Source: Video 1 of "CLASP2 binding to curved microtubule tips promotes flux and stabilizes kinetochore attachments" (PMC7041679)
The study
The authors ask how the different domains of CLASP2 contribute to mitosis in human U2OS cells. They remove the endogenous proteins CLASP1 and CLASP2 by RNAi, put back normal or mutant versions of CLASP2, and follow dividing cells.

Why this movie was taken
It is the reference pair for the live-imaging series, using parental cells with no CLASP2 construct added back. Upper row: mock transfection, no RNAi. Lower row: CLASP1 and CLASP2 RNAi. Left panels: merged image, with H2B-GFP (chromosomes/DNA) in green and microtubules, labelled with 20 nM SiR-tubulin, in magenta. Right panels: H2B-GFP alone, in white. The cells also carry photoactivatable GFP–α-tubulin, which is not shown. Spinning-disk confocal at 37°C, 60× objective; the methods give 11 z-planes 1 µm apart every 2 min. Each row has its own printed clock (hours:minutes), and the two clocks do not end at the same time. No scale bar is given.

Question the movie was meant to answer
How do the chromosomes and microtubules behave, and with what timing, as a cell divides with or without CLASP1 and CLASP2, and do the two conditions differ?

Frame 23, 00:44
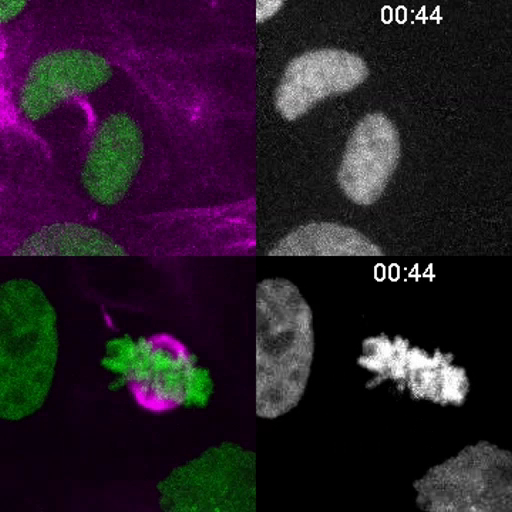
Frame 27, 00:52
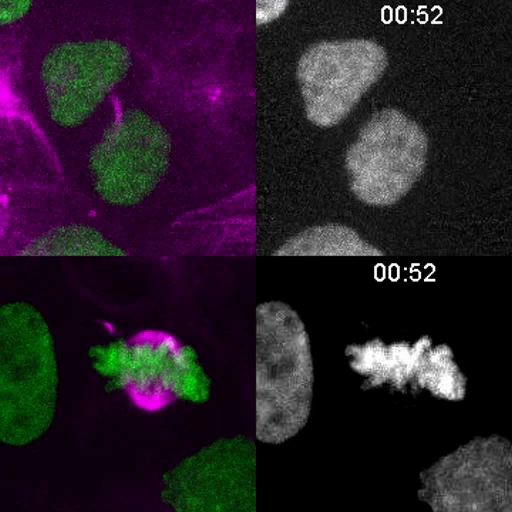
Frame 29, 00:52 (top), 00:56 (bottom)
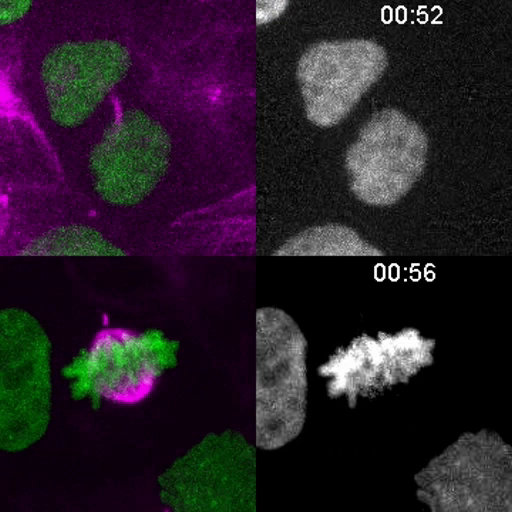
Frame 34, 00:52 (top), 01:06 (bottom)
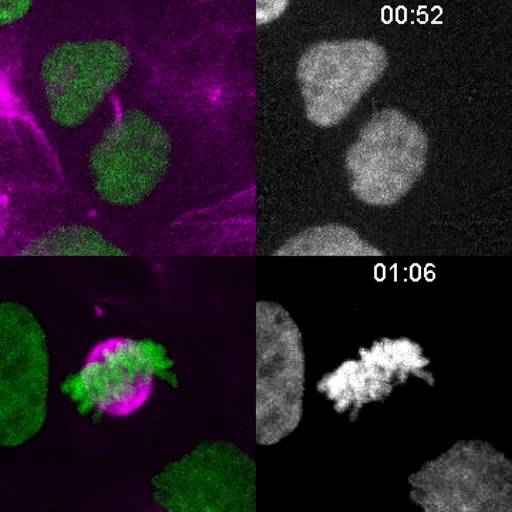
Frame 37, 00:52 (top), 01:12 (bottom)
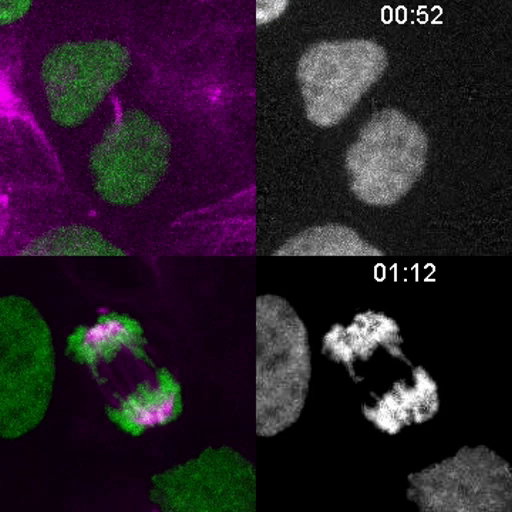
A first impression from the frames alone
What looks like the same projecting chromosome arm persists for about 20 minutes, turns with the plate, and disappears just before anaphase. A thin H2B arm leaves the same face near the same plate end at 00:44. A stub or arm is seen there in most views to 01:06, with 00:46 ambiguous, while the plate turns through roughly 50 degrees. It is hardly visible at 01:08, and chromatids are separating by 01:10. The notes treated the arms mainly as repeated gain and loss of alignment. An alternative is that one chromosome near the plate edge was the long-term holdout, while others came and went around it. The checkpoint can be sustained by very few unattached kinetochores (established knowledge). That this arm belongs to such a chromosome is inference. One caution is that published delays between last attachment and anaphase are usually longer than the 2-4 minutes here, so the arm may mark unequal polar ejection or poor plate packing rather than an unattached kinetochore.

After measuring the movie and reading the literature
A chromosome arm juts out before anaphase
In one CLASP-depleted cell, a chromosome arm sticks out at the same site on the metaphase plate for about 24 minutes and is shorter, not gone, in the last frame before anaphase; in one of five sister movies a similar arm is still fully out when the cell divides, so losing such an arm is not always needed.

The test that would decide the holdout idea, a kinetochore and Mad1 or Mad2 marker in 3D, cannot be run on these files. What follows concerns visible arms only, in one depleted cell and five sister movies.

The first reader saw a chromosome arm leave the plate of the CLASP-depleted cell, turn with it for about 20 minutes and disappear before anaphase, and suggested that it marked the last chromosome holding the checkpoint.

The persistence is real. With the plate turned flat, a projection sits at one site near the left end in 13 of 13 frames from 00:44 to 01:08, while the plate swings through about 52 degrees. Shuffling positions rarely gives this (p=0.002-0.004 at 7 pixels, 0.012-0.028 at 5). That shows a fixed site, not necessarily one arm: position scatters by 17 pixels. The arm tip lies outside the bright spindle, with tubulin signal at background in all 13 frames.

The disappearance is only a shortening. The arm goes from 15-16 pixels at 01:02 to a 7-pixel stub at 01:08, the last frame before sisters part. At that moment a second arm at the other plate end is longer (10 pixels), and a third had come and gone in mid-plate. Arms on the same face are seen before the reported start.

The sister movies are mixed. In Video 8 (deltaC-Gcn4), a similar arm stays in 11 of 12 frames and is 13 pixels long in the last frame before separation. That one case shows that an arm can still be out at anaphase, though it lies nearer mid-plate. In Videos 2, 7 and 9, protrusions are shorter by the last frame, and Video 5 has no lasting arm. Shortening before anaphase is therefore common, which goes against my reading. Video 2, the wild-type rescue, is no better than shuffle, so there is no adequate CLASP-normal control. Plate tilt does not explain the changing arm height (p=0.21).

The best reading, at about 65%, is an arm of a congressed chromosome at the plate rim. That it is congressed, and why it hangs out, are inferred. Arm position and congression are known to be separable (PMC5372006); what remains new is one described example.

The paper attributes the delay to slow congression, and I found no discussion of the arm, but its Fig. 5A metaphase panel shows it. This cell takes over an hour, while plotted parental RNAi cells end near 46 minutes, so it is not typical. Low interest.

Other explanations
1) Checkpoint holdout: this arm marks the last unattached chromosome and its attachment releases anaphase. About 10%. For: long delay; arm shortens from 15-16 to 7 px over the last 6 min; protrusions also shorten before separation in V2, V7 and V9. Against: stub and second arm at 01:08, V8 (1 of 5). The needed test, a kinetochore plus Mad1 or Mad2 marker in 3D, cannot be run on these files. Fig. 6E gives only about 5% Mad1-positive metaphases in parental CLASP RNAi cells, but after 1 h MG132, so it does not decide this cell.
2) Several arms in turn at a favoured site. About 20%. For: 17 px scatter, weak frames 24-27, 2-min sampling. The shuffle test shows a fixed site and cannot tell this from one arm.
3) Display, focus or segmentation effect. About 5%. Against: seen by eye in unprocessed frames, neighbour nucleus steady at 74-87. For: summed H2B changes with view (6.8-9.9 x10^5).
4) CLASP-specific change in arm ejection. Not separable: the mock metaphase spans only about 3 frames, and in V2 (wild-type rescue) 4 of 6 frames is no more than shuffle. There is no adequate CLASP-normal control among the movies opened.

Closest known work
Nearest opened: PMC5372006 (review). It says polar ejection forces act on arms, that Kinesin-10 provides the major force for arm orientation, and its reference list has Levesque and Compton 2001 (by title: Kid is needed for arm orientation and oscillation, not congression; not opened). Same: arm position and congression can be separated. Left as new: one arm site followed to anaphase in one CLASP-depleted cell, descriptive only.
PMC6359495 (opened): late-aligning chromosomes after Kid depletion tracked into anaphase. Differs: whole chromosomes near poles.
PMC7041679 (source, opened): CLASP loss delays congression and anaphase; no arm tracking found.
PMC5949338 (opened): no usable timing. PMC4742958, PMC6406671: search openings only. I found no open paper measuring last attachment to anaphase, so I make no claim from that delay.

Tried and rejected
Went against my reading: V2's arm falls from 16 to 2 px, V9's from 6 to 3 and V7's to 1-2 px in the last frame before separation; plate width does not explain arm height (rho -0.37, p=0.21); V2 and V7 no better than shuffle and V9 only at 5 px. V8 was p=0.068 at 5 px in the first run and 0.005 after the crop limits were changed; at 7 px it was 0.002 both times. V8's first frame reads only 4-5 px.
Rejected: a morphological-opening detector that missed the arm in frames 27, 31 and 33; summed H2B as a focus test, inconclusive. My first draft said the arm dims because of tilt and that arms are not confined to depleted cells on the strength of V2; the first is unsupported, the second is by eye only. No conversion to micrometres was made. Fig. 5 was viewed in the first round of calls, so the measurements were not blind to it.

